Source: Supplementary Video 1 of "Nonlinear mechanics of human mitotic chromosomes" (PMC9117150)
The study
The authors isolate native mitotic chromosomes from human cells (U2OS or HCT116) arrested in mitosis with nocodazole, and handle single chromosomes with dual-trap optical tweezers, fluorescence microscopy and microfluidics. The cells express BirA fused to the telomere protein TRF1 and are grown with biotin, so that the chromosome ends carry biotin.

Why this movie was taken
It belongs to the description of the handling method. It is a single bright-field view, with no fluorescent marker, inside a microfluidic flow cell. The two large round objects are streptavidin-coated polystyrene microspheres, 4.6 µm in diameter, each held in an optical trap; the traps can be moved independently and buffer flow can be switched on. The small object is a chromosome. The cell line of this chromosome is not stated. The printed clock (min:sec) runs from 00:00 to 00:27 over 296 frames, about 0.09 s apart if evenly spaced. Scale bar 5 µm.

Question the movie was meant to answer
How do the chromosome and the two microspheres behave relative to each other under flow and trap movement, and what contacts, if any, form between them?

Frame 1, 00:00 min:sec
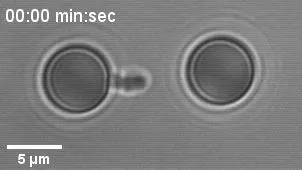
A human mitotic chromosome, taken from a nocodazole-arrested cell, is here turned into a tether that can be gripped by its ends. Such a chromosome consists of two sister chromatids, each a long DNA molecule wound on histones and compacted into loops, with condensins and topoisomerase IIα among the known organisers. In a cell this body must withstand spindle forces without losing its form. The handles rest on telomere biology: TRF1 binds the TTAGGG repeats at chromosome ends, so the BirA fused to it deposits biotin there, and streptavidin on each microsphere can bind that biotin very tightly and almost irreversibly. The experiment tests whether one chromosome can be held by opposite ends, so that later trap movements load its chromatin.

At the start, the chromosome appears attached at one end only. Its compact, rod-like body, roughly 3 µm long, meets one microsphere and projects toward the other, while its far end stops about 3 µm short, with no visible link across. Contrast comes from the dense chromatin refracting light, so sister chromatids and centromere are not resolved. The contact is probably telomeric biotin–streptavidin, but nonspecific sticking would look the same, and a single frame cannot show whether flow is orienting the chromosome or whether the attachment bears force.

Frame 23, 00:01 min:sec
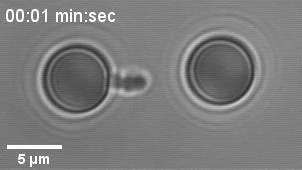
The chromosome stays held at one end and keeps its shape and direction over these one to two seconds. Its body does not measurably lengthen, bend or swing, its far end remains about 3 µm short of the second microsphere, and neither trap moves appreciably, so no tether has formed and the chromatin is not being loaded between the microspheres.

The steadiness is itself informative. A rod this size on a loose, flexible link should wander through perhaps tens of degrees in this time by thermal motion (my rough estimate). Something therefore probably restrains it: steady flow aligning it away from the microsphere, or a short or broad contact, perhaps through the telomeres of both sister chromatids, that resists pivoting. The interval is too brief to decide between these. A change in flow would separate them, since a flexible link would let the chromosome reorient while a stiff one would resist.

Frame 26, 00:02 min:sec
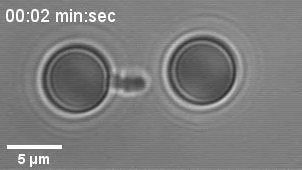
The chromosome is still held at one end while its free telomeric end is offered a second binding surface. The far microsphere steps about 1.7 µm toward it within roughly a quarter of a second, narrowing the gap from about 3 µm to between 1 and 2 µm (diffraction rings blur the exact edge). The jump is far too fast and directed for drift, so the trap was moved.

The chromosome does not shorten, but its outer part shifts about 0.1 µm sideways as the microsphere arrives, away from the side on which the microsphere's centre lies. The shift is small, yet several times the chromosome's earlier jitter of a few hundredths of a micrometre. A taut, unseen link would have drawn the tip the other way or let it recoil along its axis, so such a link is unlikely. Two causes fit better: fluid pushed aside by the moving microsphere, which should die away once it stops, or a steady buffer flow along the chromosome that now divides around the nearer microsphere. Biotin and streptavidin bind only over nanometres, so the free end must come essentially into contact before capture can occur.

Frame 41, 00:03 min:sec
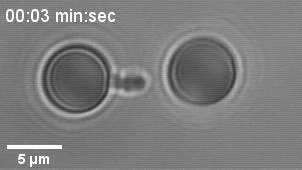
The chromosome's free end remains uncaptured for nearly all of this second: its body keeps its length and direction while the second microsphere waits 1–2 µm away. Proximity alone has not joined them, as expected if the telomeric biotin must physically touch the streptavidin surface.

Only at the very end does the second microsphere start to move again. Its edges smear across the chromosome's long axis while those along the axis stay sharper, which most simply means the trap is moving sideways during the exposure. This single blurred moment does not establish the direction. The microsphere's centre had been sitting about 1 µm off the chromosome's axis, so the operator is probably lining it up with the free end, although a move away remains possible. The chromosome does not follow the sideways movement, so there is still no sign of a force-bearing link between them.

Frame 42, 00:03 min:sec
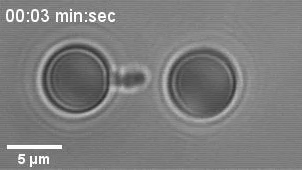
The chromosome's free end is still uncaptured, and the second microsphere is being positioned to meet it. Within a fraction of a second the microsphere moves about 1.1 µm sideways, crossing the chromosome's long axis. This supports the earlier guess of alignment over withdrawal, although the gap of about 1.5–2 µm is not closed.

The chromosome keeps its length but tilts a few degrees, its free end shifting about 0.3–0.4 µm opposite to the microsphere's travel. A taut link, or simple drag by fluid moving with the microsphere, should have carried it the other way. Thermal wobble is also unlikely, because the tip had been jittering by only a few hundredths of a micrometre and moves just as the microsphere crosses. In the previous position too, the tip lay on the side away from the microsphere's centre, and it stayed there while the microsphere rested. A steady buffer flow running outward along the chromosome and dividing around the second microsphere would do this, and would also explain why the singly held body points so steadily. Flow is known to orient captured chromosomes in a closely related method (PMC12246412). No moving tracer shows flow here, so this remains a guess. The tilt also shows that the held end has some give.

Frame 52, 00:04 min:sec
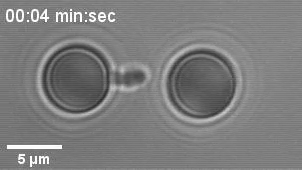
The chromosome remains tethered at one end only, with its free telomeric end still about 1.5–2 µm from the second microsphere. That end shifts by another 0.1–0.2 µm in the same direction as before, just as the sideways trap movement finishes. The body then holds this tilted angle, at unchanged length, while the microsphere rests, its tip staying within roughly 0.05 µm.

The held angle argues against plain thermal motion: a freely diffusing body would wander, whereas this one jumped when the microsphere moved and then stopped. The chromosome has settled into a new resting direction, turned away from the microsphere's new side. Steady flow diverted around the repositioned microsphere is the likeliest reason, because fluid merely stirred by the movement would have come to rest almost at once. A weak optical effect of the nearby trap is not excluded.

At the very end, the second microsphere's sides blur along the chromosome's axis and its centre shifts slightly toward the chromosome, so the trap is probably beginning a new approach. The chromosome does not respond, and nothing yet shows that its free end has been captured.

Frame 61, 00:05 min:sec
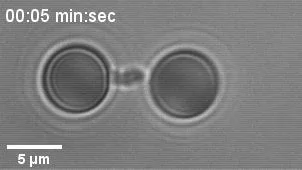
The chromosome's free end is now brought to the edge of possible capture, while its other end stays held. The second microsphere closes in along the chromosome's axis in two quick steps, about 1.1 µm and then, after a pause of roughly half a second, another 0.4 µm. This confirms the approach suspected earlier. The operator is probably creeping in so that telomeric biotin meets streptavidin without crushing the chromatin.

The chromosome keeps nearly its full length without buckling. During the first step its tip moves about 0.1–0.15 µm further from the microsphere's midline, increasing the tilt by two or three degrees. That is the same avoidance as before, stronger now that the obstacle is nearer, and it fits flow parting around the microsphere better than attraction or a link. Its tip and the microsphere now appear almost to touch, but the last step is still blurred, and the microspheres look about 6 µm wide against the scale bar instead of 4.6 µm, so rim-to-rim gaps cannot be read exactly. Contact is possible and binding is unproven; only the chromosome following or resisting a later retraction would show a tether.

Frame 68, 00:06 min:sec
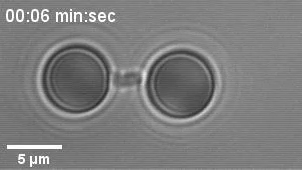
The chromosome now sits as a bridge between the two microspheres, probably in contact with both, which gives its telomeric biotin a chance to bind the second streptavidin surface. The final approach adds about 0.3 µm and ends within a frame or two, then the trap holds still for the rest of the interval.

As the step finishes, the chromosome's outer part shifts sideways by about 0.2 µm, undoing much of its earlier tilt and bringing its tip nearer the second microsphere's midline, where it stays. Earlier approaches turned the tip away from that midline, so this is the first movement toward it. The second microsphere's rim also brightens just where the chromosome meets it and stays bright, as expected once chromatin lies against or over that edge. The visible body looks slightly shorter, though the rim overlaps the tip and could hide that much. Contact or early capture is therefore plausible, but overlap of the rim with the tip could shift its apparent position, and fluid squeezed from the narrowing gap could nudge it. Waiting here should help bonds form, but only pulling back can test whether a tether bears force.

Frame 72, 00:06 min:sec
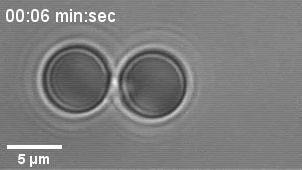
The chromosome's free end is now pressed close against the second streptavidin surface, probably to force the encounter that gentle contact had not guaranteed. The second microsphere drives about 2.6 µm along the chromosome's axis in roughly a third of a second, until the two microspheres' rims meet and hide most of the chromatin.

The first microsphere moves by less than 0.02 µm, and not away from the push, so any force passed through the chromosome is small beside the trap's hold. This also shows that a large, fast step of the second trap does not by itself displace the first, whether through fluid drag or optical crosstalk. A dark smudge appears over the near edge of the second microsphere, probably the chromosome's outer part now overlapping it; whether it has tilted aside, slid past or been compressed cannot be seen. Overlap would bring more biotin near streptavidin, but could also favour nonspecific sticking along the arms.

How tightly the chromatin is squeezed is uncertain. Taken literally, the scale bar and the 4.6 µm diameter leave about 2.4 µm between the surfaces, but the microspheres measure about 6 µm against the same bar. Either their rims are widened by diffraction or the bar overstates distances, in which case the gap is much narrower.

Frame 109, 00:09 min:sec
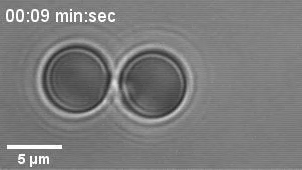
The chromosome is held pressed between the two microspheres for about three and a half seconds, probably a deliberate wait for biotin on its second end to find streptavidin. Neither microsphere moves measurably. Biotin binds streptavidin quickly once the two touch, so the slow step is more likely the search: telomeric chromatin must wriggle until a biotin-bearing site meets the surface. A longer wait could also allow several bonds, since each chromosome end carries two sister telomeres, but it gives nonspecific chromatin sticking time too.

The dark smudge over the second microsphere's near edge stays in place, so the chromosome's outer part is probably wedged or stuck there. The bright spot between the rims dims by a few per cent late in the wait. The rims keep their contrast at that moment, so this is not an obvious focus change, but it is too small to read as chromatin moving. Capture still cannot be judged until the microspheres are pulled apart.

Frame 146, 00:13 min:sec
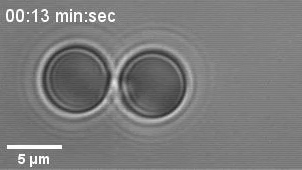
The chromosome stays pressed between the two streptavidin surfaces for another three to four seconds, so its second end has now had roughly seven seconds in which to bind. Neither microsphere moves measurably, and the disturbed patch at the second microsphere's near edge, probably the chromosome's outer part, stays put. The slight dimming between the rims noted earlier persists but does not progress, so it gives no sign of chromatin continuing to move.

This stillness shows that the chromatin is neither visibly slipping out of the gap nor pushing the microspheres apart. It does not show that the chromatin is relaxed, because stiff traps could hide a small elastic push. Biotin–streptavidin bonds may be accumulating, and each would be effectively permanent on this timescale, but bond formation produces no bright-field signal. A bound end and a merely trapped one would look identical here, so capture remains untested until the microspheres separate.

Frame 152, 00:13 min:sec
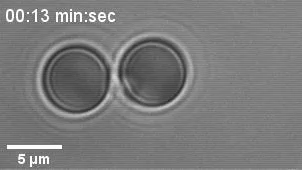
The chromosome's outer part is now being sheared sideways between the two streptavidin surfaces, probably to bring a different patch of microsphere against its telomeric biotin. After resting for most of the interval, the second microsphere moves about 1 µm across the chromosome's axis within roughly 0.2 s. This reverses most of the earlier sideways adjustment and leaves its centre about 0.6 µm off the first microsphere's midline. Spacing along the axis is unchanged, so this is not yet the pull that would test capture.

The disturbed patch, probably chromatin, stays roughly in place while the microsphere slides past it. The outer chromosome therefore seems not to be carried along as a firmly stuck body would be, which weakens my "stuck" reading. Overlapping microsphere rims could mimic this, however, and a telomeric bond on flexible chromatin could permit it. The first microsphere does not visibly follow, so any force transmitted through the chromosome is too small to displace it measurably.

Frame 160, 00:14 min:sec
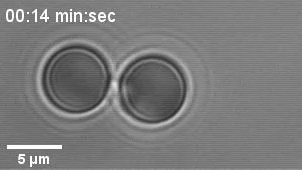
The chromosome's outer part is sheared back the other way, so the operator is probably rubbing the second streptavidin surface across it to expose more telomeric biotin to binding sites. After resting for most of the interval, the second microsphere moves about 1.5 µm across the chromosome's axis within roughly 0.2 s, more than undoing the last shift. Its spacing from the first microsphere is unchanged, so this is still not a pulling test.

The disturbed patch again fails to travel fully with the microsphere, shifting perhaps a third as far. Chromatin held at one end and lightly dragged or hinged at the other could do this, and so could a flexible telomeric bond. The bright spot between the rims moves about half as far, as overlapping diffraction rings would, so I may have been too ready to read these features as chromatin. The first microsphere stays put, leaving no measurable sign of transmitted force.

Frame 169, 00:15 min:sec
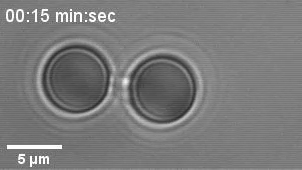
The second end of the chromosome is now starting to be tested. After staying pressed in place for most of the interval, the second microsphere retracts about 0.9 µm along the chromosome's axis within roughly 0.1–0.2 s, its first backward step since the wait.

The bright spot now sits on the second microsphere's near rim, slightly to one side of the first microsphere's midline. Going back with that rim is no proof of attachment: the same local brightening appeared before the pressing, when the chromosome had simply reached the second microsphere. It does suggest that chromatin still spans to that surface, as a bound telomere would, or as a squeezed or folded chromosome springing back toward its resting length would. Across the axis the spot stays close to the first microsphere's midline, although the second is about 0.9 µm off it, so the first end still seems to set the chromosome's direction. The disturbed patch over the second microsphere disappears, as if the outer chromosome no longer overlaps it, although altered ring interference could also erase it.

The first microsphere does not follow. The gap is still narrower than it was when the chromosome stood free, so chromatin is probably slack, and this step cannot yet show that the attachment bears force.

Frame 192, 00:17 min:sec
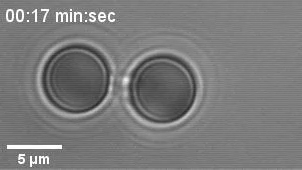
The chromosome appears to have settled between the microspheres after the first backward step, with no further change over about two seconds. Neither microsphere moves appreciably, so the attachment is not being tested further. The bright spot on the second microsphere's near rim, which probably marks where chromatin meets it, stays in place to within about 0.1 µm, showing only small flicker.

This steadiness says a little about the last step. If a squeezed chromosome were still slowly unfolding, the spot should have changed shape or slid along the rim; instead, any spring-back was essentially finished early, or is hidden under the rims. A freed end might also have swung away, but in this narrow gap the microspheres could still confine it. Telomeric capture, nonspecific sticking and simple confinement therefore all remain possible. The microspheres' spacing is still shorter than when the chromosome stood free, so its chromatin is probably slack, and only a longer retraction can distinguish these cases.

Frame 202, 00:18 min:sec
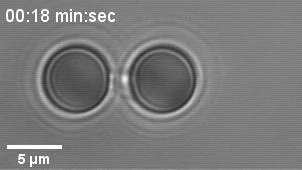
The chromosome's two possible attachment sites are now lined up, probably so that the coming pull acts along its length instead of bending it. The second microsphere moves about 0.9 µm sideways within roughly 0.1–0.2 s, bringing its centre level with the first, and then rests. Spacing along the axis is unchanged, so the chromatin has not been extended.

The bright spot, probably the place where chromatin meets the second rim, ends within about 0.1–0.2 µm of where it was and stays near the first microsphere's midline. Simple ring overlap should have carried it roughly half as far as the microsphere, so this favours a real chromosome held in direction from its first end. Chromatin firmly fixed to a non-rotating second surface should have been swept sideways, yet it was not. That could mean the second end is unbound, but capture is not excluded: a telomeric bond can flex, and a trapped sphere can rotate, here by about 20°, beneath a stationary attachment. Such rotation is usual when chromosomes are aligned in a closely related set-up (PMC12246412).

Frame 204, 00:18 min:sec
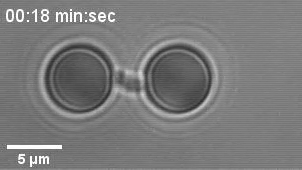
The chromosome is now pulled from its second end, and for the first time both microspheres respond. Within about 0.2 s the second microsphere retracts roughly 1.4 µm, and the first, almost unmoved as the pull begins, then shifts about 0.3 µm after it. Force is therefore very probably passing through the chromatin, so the second end is captured strongly enough to bear load. Fluid drag and optical crosstalk are poor alternatives, because earlier trap steps of up to 2.6 µm, crossing the same spacings, moved the first microsphere by less than 0.02 µm. A coincident shift of the first trap by the operator cannot be ruled out. The initial lag suggests that slack had to be taken up before load rose. At about 0.5 pN/nm, the trap stiffness in a related set-up (PMC12246412), such a shift would mean roughly 100–150 pN, but stiffness here is unknown.

The chromosome emerges as a broad body spanning the gap, without visible thinning or breakage. It slants by roughly 25°, opposite to its tilt before pressing, so its outer end now meets the other flank of the second microsphere. Its slant and visible length, no greater than at the start, argue against much stretch. Load at such a short spacing suggests that at least one attachment lies off the midline or partway along an arm. Telomeric biotin is a likely anchor, since non-biotinylated chromosomes did not attach in that related set-up, but nothing here shows which part is bound.

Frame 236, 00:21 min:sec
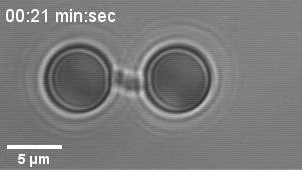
The chromosome holds steady as a bridge between the microspheres for about three seconds after the pull, so the chromatin neither creeps much longer nor detaches visibly. The body keeps its slant of about 25° and its banded outline, and the spacing between microspheres grows by only about 0.05 µm, mostly in the first second or so.

Early in the hold, both microspheres and the chromosome shift together by about 0.06–0.07 µm toward the first microsphere's side, within about a third of a second. Because both move the same way, this is not load coming off the chromatin; a small change in buffer flow, or in the optics, would do it. Apart from that shared step, most of the first microsphere's 0.3 µm displacement persists, as expected if a captured chromosome balances its trap with a steady elastic load. If so, the chromosome shows no large slow relaxation, as might occur if chromatin loops were rearranging or bonds were failing. The persistent slant suggests attachments away from the microspheres' midline, or modest tension. A longer retraction is still needed to show how the chromatin stretches.

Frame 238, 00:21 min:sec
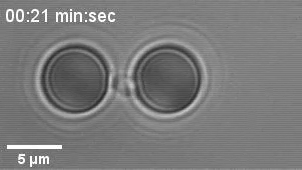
The chromosome appears to be unloaded, and the first microsphere's response strengthens the case for a force-bearing tether. The second microsphere moves about 0.9 µm back toward the chromosome within roughly 0.2 s, and the first moves about 0.3 µm the opposite way. The first responds from the outset: when the second has made about a quarter of its step, the first has already made roughly half of its own. During the pull the first lagged; here it leads. That is what a tether under tension should do, giving up its load over the first part of the return and then going slack, so that the rest of the movement no longer reaches the first trap. The first microsphere ends slightly beyond its place before the pull, by about 0.1 µm, most of which is explained by the earlier shared shift, so it relaxes and is not clearly pushed.

The spacing shrinks by about 0.6 µm. The chromosome's visible body swings from a slant of about 25° to about 40° and moves off the midline, by roughly 0.6 µm at its outer end. The slack is therefore taken up largely by tilting or bowing aside, with little room for elastic shortening beyond what unloading needs. This says nothing about whether the bond is telomeric.

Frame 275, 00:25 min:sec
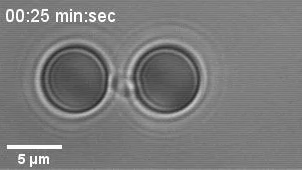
The chromosome rests, probably slack, between the two microspheres for about three to four seconds after unloading, without visibly letting go or changing shape. Its outer part stays off the midline beside the second microsphere at the same tilt. The spacing between microspheres is constant, and their shared shift of at most about 0.1 µm is too small and too uniform to signal a change in force.

The first microsphere neither creeps back toward the chromosome nor is pushed away, so whatever recoil or folding followed unloading was fast and finished, with no visible slow recompaction of chromatin. The stable tilt suggests that the body is restrained near both ends, since a free end might have wandered, but the narrow gap could also confine it. Stillness at this spacing cannot show whether the second contact is a telomeric biotin–streptavidin bond or nonspecific sticking. Another pull that again displaced the first microsphere would show that the force response is repeatable.

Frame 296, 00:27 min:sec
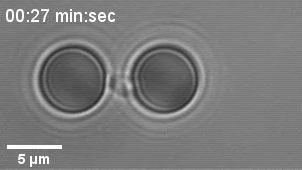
The chromosome ends the movie still bridging the two microspheres, probably slack, with no sign of release, stretching or refolding over the last two seconds. Both microspheres and the chromatin between them shift together toward the first microsphere's side, by about 0.2 µm in all. They do so in two brief steps, each lasting about half a second or less, with rests between, so slow instrument drift is a poor explanation.

A change in buffer flow is more likely, because flow drags both trapped microspheres the same way. If flow had been running outward along the singly held chromosome, as its early steadiness and deflections suggested, turning it down would let both slide back in just this direction. An adjustment of the traps or optics would look similar, and no tracer shows the fluid. The spacing grows by only about 0.05 µm, so the step hardly loads the chromatin. The chromosome keeps its slant and banded outline throughout, as a body restrained near both ends would, although the narrow gap could also hold it.

No second pull comes, so the case for a force-bearing tether rests on the first microsphere's 0.3 µm shift during one retraction and its reversal on unloading. That makes capture at both ends very likely, but bright field cannot tell telomeric biotin–streptavidin bonds from nonspecific sticking.

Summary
A mitotic chromosome is two sister chromatids of looped, compacted chromatin. Here it is handled through biotin at its telomeres, which streptavidin can grip. It begins held at one end, about 3 µm of it visible, with its other end free (00:00). It keeps its shape while the second microsphere approaches and is aligned (00:02–00:06), but its free tip swings by up to about half a micrometre, turning away from whichever side that microsphere occupies until the two appear to meet. The microsphere then presses in and hides most of the chromatin (00:06), waits about seven seconds, and shifts sideways twice (00:13–00:14), probably to help capture. After a small retraction (00:15) and realignment (00:17), a longer pull reveals the chromosome as a compact body slanting across the gap (00:18). The first microsphere follows by about 0.3 µm, then returns when the second moves back (00:21). The chromosome very probably went from single-end to two-sided attachment and carried load. It ends bridging the microspheres, apparently slack, slanting more steeply, without visible stretching or breakage (00:27).

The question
The movie answers most of this. The first contact is clear: the chromosome stays on one microsphere while the other moves freely (00:00–00:06). A second contact forms at some point between first touch and the pull (00:05–00:18), most likely during pressing. The best evidence is the first microsphere's lagging shift during the pull (00:18) and its prompt return on unloading (00:21). Other trap steps, up to 2.6 µm, moved it by less than 0.02 µm, so drag and crosstalk are poor explanations; a deliberate shift of the first trap is not excluded, and there was only one pull. Telomeric bonding cannot be told from sticking here, though in a related method chromosomes without biotin did not attach (PMC12246412).

Flow is not directly visible, but two things suggest it. The singly held chromosome points steadily outward and is deflected as if flow parted around the second microsphere, and in the related method flow orients the captured chromosome for the second contact (PMC12246412). After capture, both microspheres shift together toward the first one's side in brief steps (00:19, 00:25–00:26), as they would if that flow were turned down. Another movie of this study shows similar shared steps after capture. Trap or optical adjustment remains possible.

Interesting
First, the singly held chromosome barely jitters, yet its tip jumps aside each time the second microsphere moves and then holds. Steady flow dividing around an obstacle explains both; several bonds or a broad contact could add stiffness. I am confident of the deflections, moderately of the cause. Repeat with flow off and with tracer particles, tracking the angle.

Second, the chromosome reappears compact after confinement in a gap probably shorter than its body. This could mean elastic recovery within a second or so, but it may only have tilted aside, as it does on unloading. Confidence is low to moderate. Image fluorescent histones during repeated compression at different speeds, with and without condensin depletion.

Third, the first microsphere lags during the pull but leads on the return, as a tether that is slack at rest and taut when pulled should. Load appears at a spacing shorter than the one at which the chromosome first bridged the gap, and the body stays slanted, so an attachment may lie off the midline or along an arm. I am fairly sure of the slack, less of where the bonds are. Mark telomeres and centromere, then record force against extension over repeated pulls, watching whether the slant straightens before force rises.

